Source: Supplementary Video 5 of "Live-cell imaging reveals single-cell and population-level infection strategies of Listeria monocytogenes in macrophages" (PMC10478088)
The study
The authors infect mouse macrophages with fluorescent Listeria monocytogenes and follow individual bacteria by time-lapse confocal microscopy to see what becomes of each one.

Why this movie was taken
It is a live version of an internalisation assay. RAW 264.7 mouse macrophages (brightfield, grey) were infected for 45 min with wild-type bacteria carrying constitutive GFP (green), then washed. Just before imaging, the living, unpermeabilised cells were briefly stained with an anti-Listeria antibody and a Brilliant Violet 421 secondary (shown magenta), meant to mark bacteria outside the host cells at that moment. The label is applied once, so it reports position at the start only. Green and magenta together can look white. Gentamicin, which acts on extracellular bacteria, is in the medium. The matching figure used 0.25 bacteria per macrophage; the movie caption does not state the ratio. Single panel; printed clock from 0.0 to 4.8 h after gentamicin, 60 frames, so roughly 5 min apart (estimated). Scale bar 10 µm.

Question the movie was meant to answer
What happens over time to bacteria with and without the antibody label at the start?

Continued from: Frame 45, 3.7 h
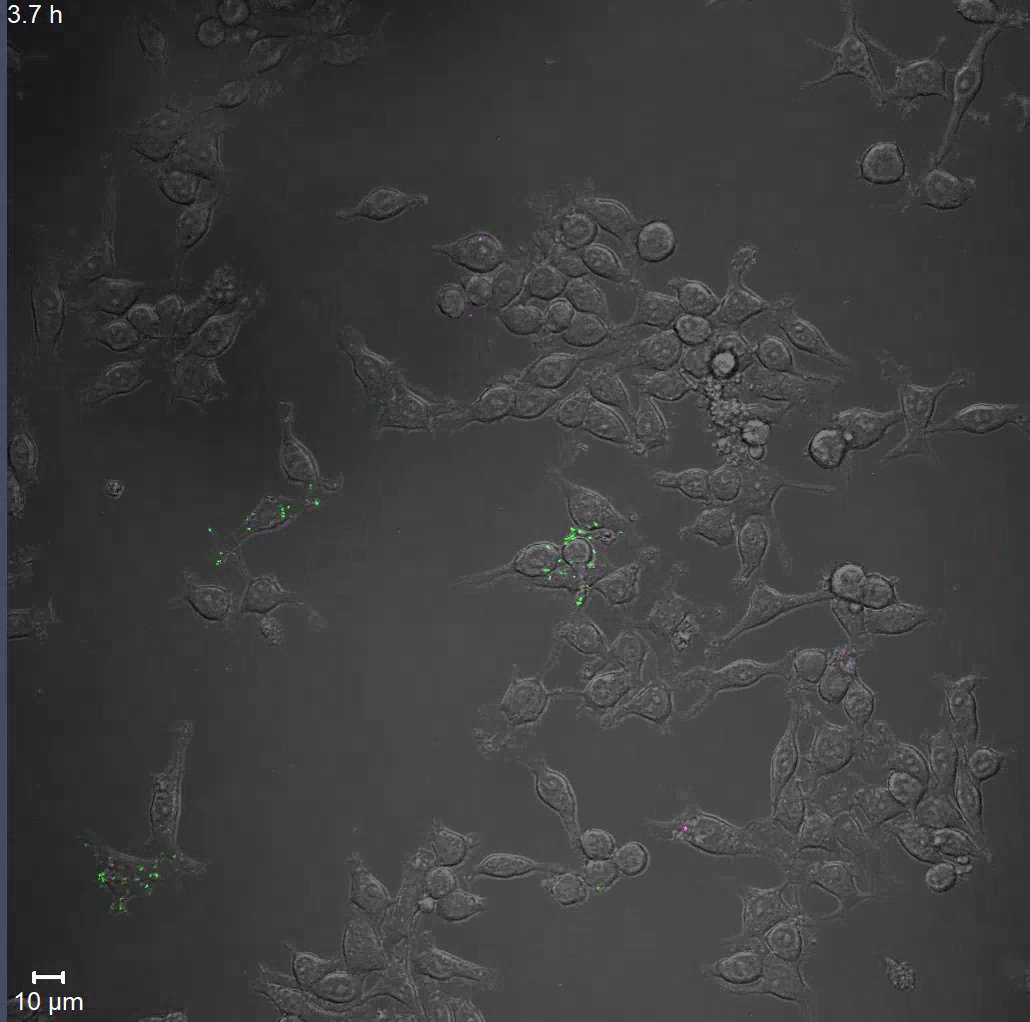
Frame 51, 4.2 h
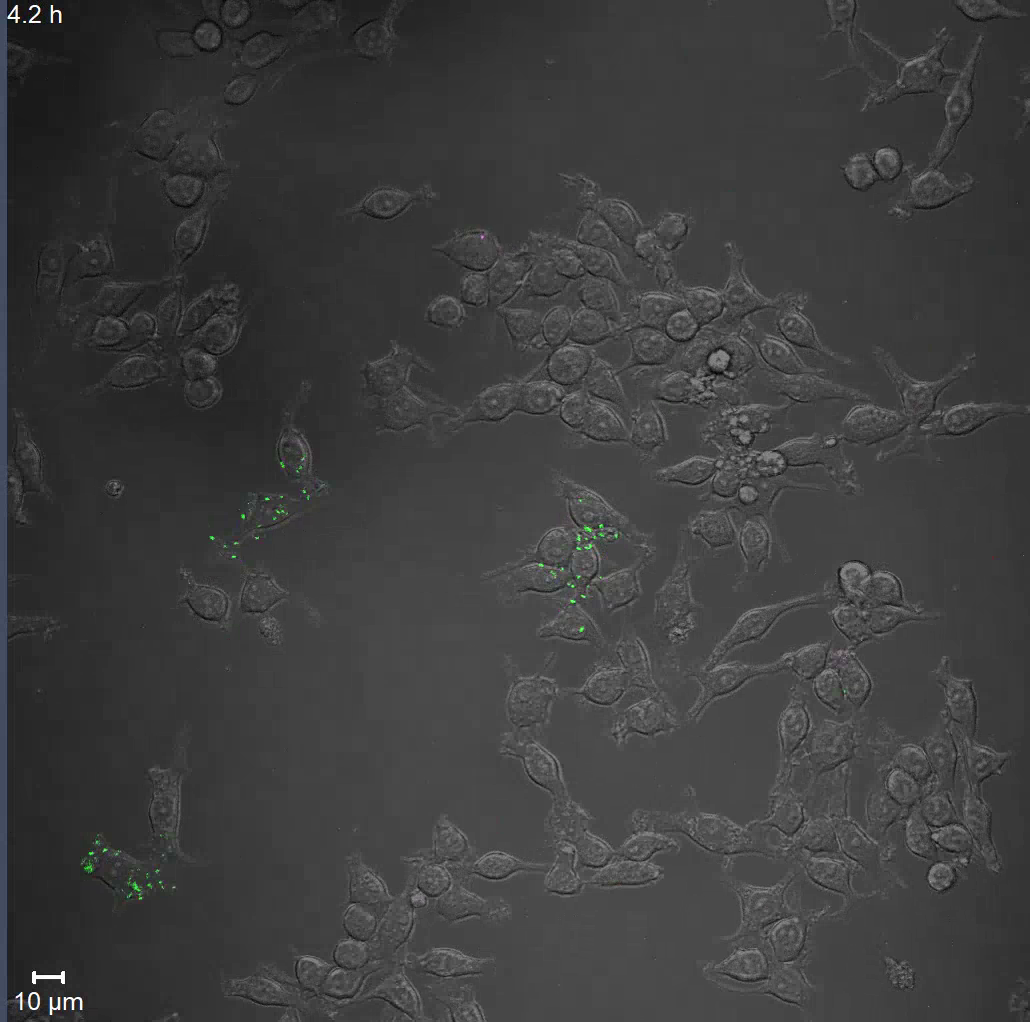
*Listeria* now probably occupies neighbours of two established hosts. Several GFP spots lie around the nucleus of the elongated macrophage's upper neighbour, where only single spots had been visible before. Below the central cluster, a spot reaches the lower neighbour's upper edge by 4.0 h and lies within its outline at 4.2 h. ActA-driven protrusions taken up by neighbours would explain this, but overlapping cells could still mislead. In macrophages, *Francisella* and *Salmonella* can also pass to a touching cell together with nibbled-off membrane (PMC4786409), so spread need not be ActA-driven.

The lower-left macrophage carries more, brighter spots, now massed at both ends, so replication probably continues, and small GFP spots reach the base of its neighbour. The lower-right daughters again show one small GFP spot, so its loss was probably focus; there is still no expansion there.

The apoptotic-looking cell's fragments disperse, and by 4.2 h vesicles overlie or sit within nearby macrophages, which may be engulfing them. Two rounded, GFP-free macrophages divide, by 3.8 and 4.1 h. The antibody spot on a lower macrophage has gone, so its attachment was at most brief.

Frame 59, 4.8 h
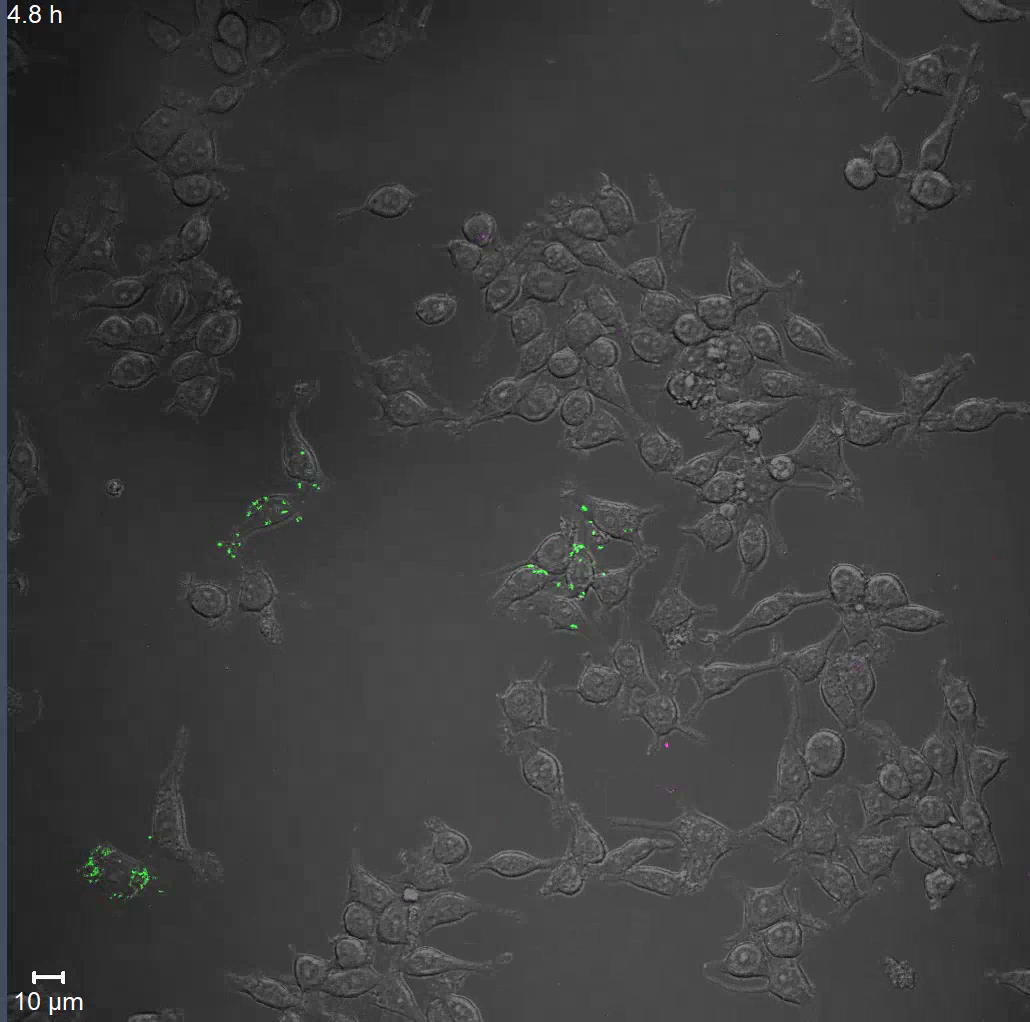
By the end, established *Listeria* infections persist in living macrophages, and the case for spread below the central cluster is firmer. One GFP spot stays with the lower neighbour as that cell reshapes and draws up toward the group, so it is probably inside or attached. The upper macrophage shifts aside with several spots near its trailing edge. In the elongated cell's neighbour, most bacteria now lie at its base near the contact, making entry of these less certain. The lower-left clumps look denser, fitting continued replication.

The antibody-only spot bordering the upper cluster stays with one daughter when its host divides by 4.6 h, still without expansion. The stained clump stays with the lower-right cells, which show no clear GFP at the end, and the labelled bacteria of both isolated pairs are no longer clearly visible; killing or focus could explain each loss. Obvious growth thus follows initially unlabelled bacteria, though few can be tracked.

The bright round body in the apoptotic debris breaks down by 4.7 h, and vesicles lie within neighbouring outlines, supporting engulfment.

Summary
Macrophages take *Listeria* into phagosomes. From other work, bacteria that break out into the cytosol multiply and spread on host actin, while gentamicin kills mainly those left outside. At 0.0 h a few macrophages carry GFP bacteria, some also antibody-labelled. For the first 0.6 h bacteria gather and scatter as their hosts crawl, with no clear growth. GFP then rises in the central and lower-left hosts from 0.7–1.7 h and in the elongated one mainly after about 1.5 h. By 4.8 h total GFP in and around each is about 7-fold (elongated), 11-fold (central) and 16-fold (lower-left) above its start, doubling about every 70 min. Growth and wide dispersal make cytosolic escape likely, though neither phagosome membrane nor actin is labelled; a companion movie shows *actA*-promoter activity 0.5–0.9 h after gentamicin. From 2.7–3.2 h single GFP spots accompany neighbours of the central and elongated hosts, with more by 4.2 h, so spread is probable, but overlap prevents proof. The three hosts show no obvious death by 4.8 h. Other macrophages keep dividing; one GFP-free cell breaks into vesicles from about 3 h.

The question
The movie answers partly. All three obvious expansions begin with GFP bacteria lacking clear antibody (0.0 h), grow by 1.7–2.9 h and persist at 4.8 h. Labelled bacteria do not expand comparably. Two at the contact of the pair beside the upper cluster stay GFP-positive as one to three spots for about 3 h, then vanish at 3.2 h; one in the pair beside the bottom cluster leaves a faint spot until its host divides at 3.4 h. So label does not mean prompt death, and the late losses could be killing or focus. The antibody-only spot bordering the upper cluster remains single from 0.0 to 4.8 h. But lack of label does not guarantee growth: GFP-only signals in the lower-right cell and at the top edge did not visibly expand. Growth would dilute the label, and loose particles and stained debris blur identification; one mass sat on the lower-left host and broke up by 1.9 h. Few bacteria can be tracked, so gentamicin killing of labelled bacteria is not shown.

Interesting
First, the three infections grow on different schedules: the central one expands fastest from 1.0–2.5 h and then slows, the lower-left one stalls at 2–3 h and then surges, and the elongated one starts late. Escape time or host restriction might differ between macrophages, though crowding and focus also distort totals. I am moderately sure of the difference, not the cause; z-stacks with a phagosome-damage reporter such as galectin-3 would test it.

Second, some apparent spread may not be transfer. GFP lies beside a cell behind the elongated macrophage from 2.2 to 3.4 h, but that pair looks clear at 4.8 h and bacteria then lie in the host's rear process. They may never have left that process, or may have been killed after release. Confidence is low; membrane-labelled recipients and an ActA mutant would help, the mutant also testing contact transfer of the kind seen for other bacteria in macrophages (PMC4786409).

Third, I saw no division in the three heavily infected hosts while many other macrophages divided, including hosts of non-expanding bacteria. Infection might delay the cell cycle, but three cells could do this by chance. Confidence is low; a FUCCI reporter in many infected and uninfected cells would test it.

